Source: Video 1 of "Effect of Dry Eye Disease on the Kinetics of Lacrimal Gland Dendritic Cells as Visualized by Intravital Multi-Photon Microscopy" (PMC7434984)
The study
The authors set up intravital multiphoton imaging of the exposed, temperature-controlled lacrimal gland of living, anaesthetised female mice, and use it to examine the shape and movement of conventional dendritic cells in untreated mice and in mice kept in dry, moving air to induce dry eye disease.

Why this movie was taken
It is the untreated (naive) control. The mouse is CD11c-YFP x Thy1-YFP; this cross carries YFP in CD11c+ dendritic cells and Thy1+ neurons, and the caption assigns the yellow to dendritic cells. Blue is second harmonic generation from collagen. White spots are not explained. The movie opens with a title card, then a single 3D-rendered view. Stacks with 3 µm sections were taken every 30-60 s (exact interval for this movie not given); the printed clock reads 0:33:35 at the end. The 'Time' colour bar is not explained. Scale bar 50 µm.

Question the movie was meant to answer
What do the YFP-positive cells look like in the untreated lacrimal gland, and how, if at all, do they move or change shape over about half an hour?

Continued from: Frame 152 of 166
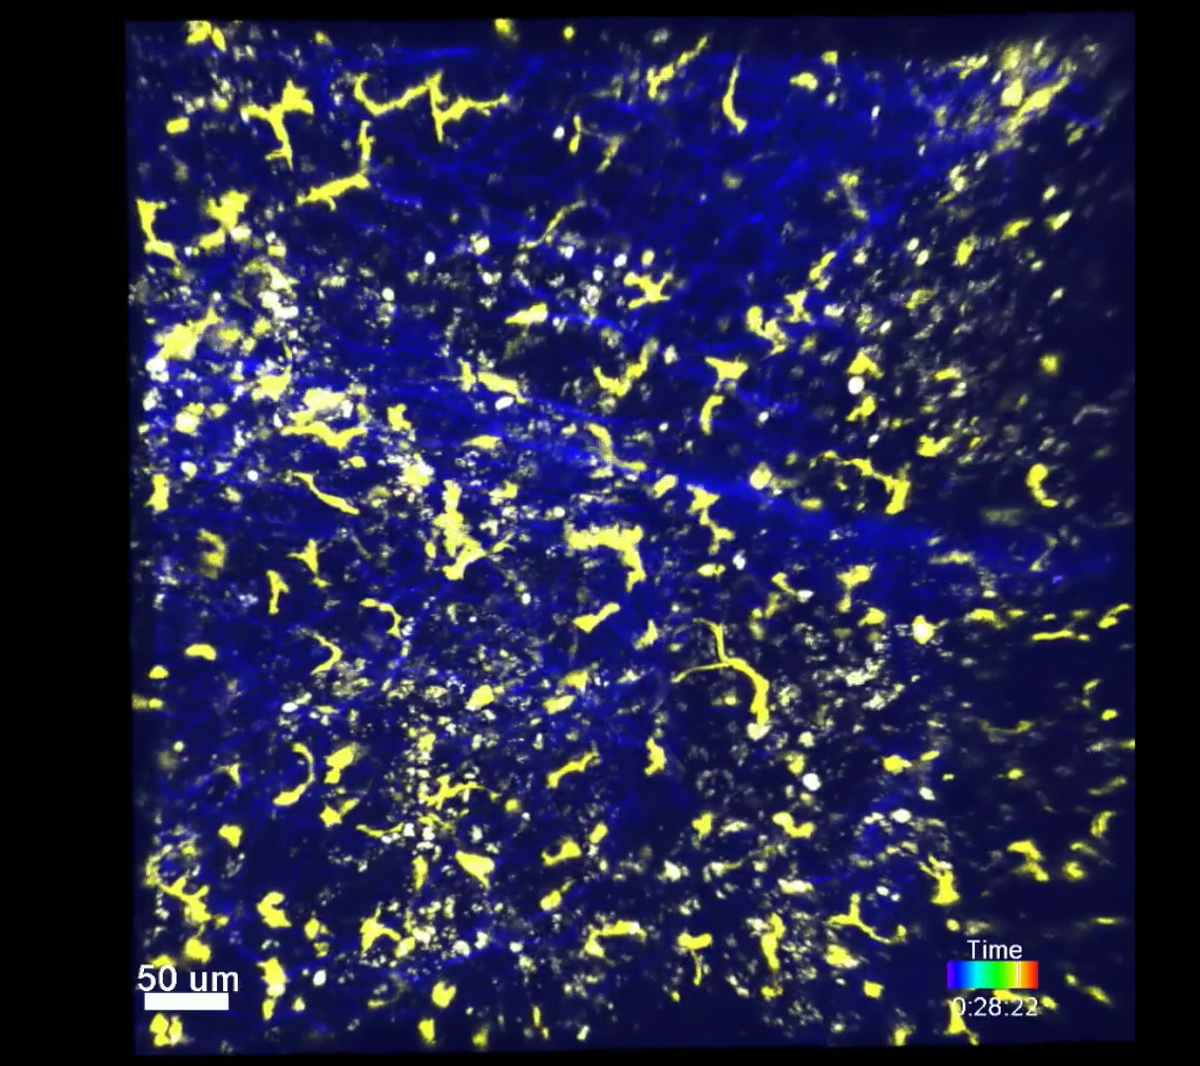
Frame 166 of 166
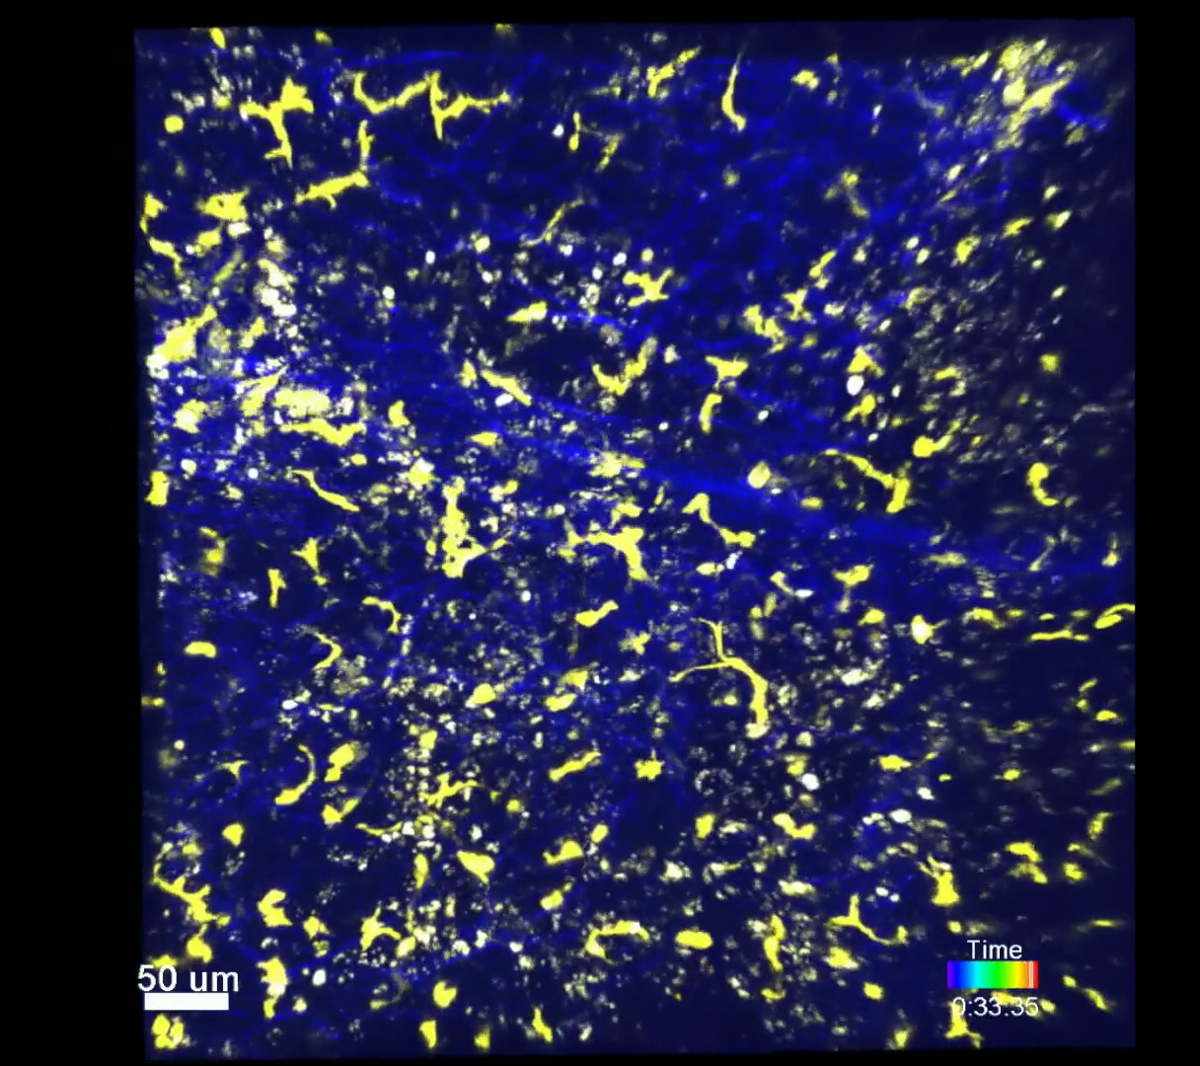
Through the last five minutes most of the naive gland's YFP-positive cells keep reshaping at fixed posts, while the small cell that crossed the collagen strand keeps crawling. It travels another 27 µm or so at about 5 µm/min, spreads to roughly 16 µm and comes to lie just above the arch below the strand. Its whole path amounts to about 42 µm net in 8 min. A second body above the strand also slides about 10 µm onto the collagen by 32:05.

The broad arch itself collapses into an irregular clump by about 29:51, then reopens as a thinner arch; whether one or two cells make it stays unsettled. The long-anchored neighbour against the strand bends from a wavy upright form into an angled one. Near the lower margin, the cell with a stem and broad head becomes a compact oval, probably by actomyosin retraction. Among the white granules, a rounded body stretches diagonally after about 31:21, where changing depth may contribute.

The long arched cell and the branched cells in the collagen meshwork are still nearly unchanged at 33:35. Overall, this baseline shows mostly sessile, varied cells with reversible, probably actin-driven probing, plus a rare cell that truly migrates. Antigen sampling is a plausible purpose, but no antigen was followed.

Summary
The lacrimal gland's acini secrete watery tear fluid into ducts, and the stroma between them houses immune sentinels. Resting dendritic cells differ by tissue: in naive skin, Langerhans cells are sessile and dermal dendritic cells crawl (PMC2583051). At 0:00 this naive gland already holds well over a hundred separate YFP-positive cells, compact, elongated or branched, among fine collagen and a thicker strand.

Through 33:35 most keep their posts. The long arched cell and the branched cells near the collagen meshwork barely change, while a minority remodel repeatedly. A rod-like cell near the lower margin draws down by nearly 20 µm to a small body at its tip by about 8 min, lets go by 19:24, returns, and ends as an oval about 22 µm long. Below the strand, two bodies meet at about 6 min and part by 14:56, and a spindle-shaped cell reaches about 70 µm, then collapses to a compact form by 24:37. Late on, one small cell crosses the strand at about 5 µm/min. The shape cycles probably reflect actin-driven protrusion and actomyosin retraction, neither labelled here. A tissue ready to sense without mass migration would behave this way, though sampling itself was not followed.

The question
Largely answered for this field. The YFP-positive cells are varied, typically 15–20 µm long with about a third at 20–40 µm, with few or blunt branches, plus some of 60 µm or more. Most stay put: of 111 bodies away from the margins, 56% kept at least four fifths of their starting area covered by YFP at 33:35, and only 18% kept less than half. A minority extend, retract, bend or round up within minutes. Migration is rare but real: one compact cell moves about 42 µm net from 25:22 to the end (frames 144 to 166). The cell against the strand crawls about 15 µm in the first 8 min (frames 76 to 98) and then stretches away (frames 130 and 166), and a body among the white granules appears to shift 15–20 µm before frame 152.

Identity remains open, since YFP could include macrophages. Overlap and changing depth blur individual histories, movement was judged in projection, and one naive field cannot show the dry-eye effect.

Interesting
1. Nearly static branched cells coexist with restless compact ones and one true migrant. They could be different cell types, such as macrophages and dendritic cells, or one type in different niches or states. The contrast is clear; its cause is a guess. Combine a Zbtb46 reporter with tracking, then stain the same field for CD64; MHC class II alone would not separate them, because in salivary glands the macrophages carry it too (PMC8766464).

2. Neighbours below the strand meet, part and meet again over minutes. Cells might touch transiently, perhaps exchanging signals or material, but overlap in depth fits too. Confidence is low. Multicolour mosaic labelling with finer depth sampling would separate these.

3. The cell against the strand keeps one end near the collagen while its other end reaches away, spanning roughly 40–45 µm at 33:35, whereas the small migrant passes the same strand without stopping. The first may be anchored by adhesion while exploring, and the second may crawl with little adhesion or at another depth. The shapes and paths are fairly certain, anchorage is not. Block integrins or label talin, and track many strand-associated cells in three dimensions. Because surgery or laser exposure might provoke late reaching or migration, compare early with late imaging and different laser powers.

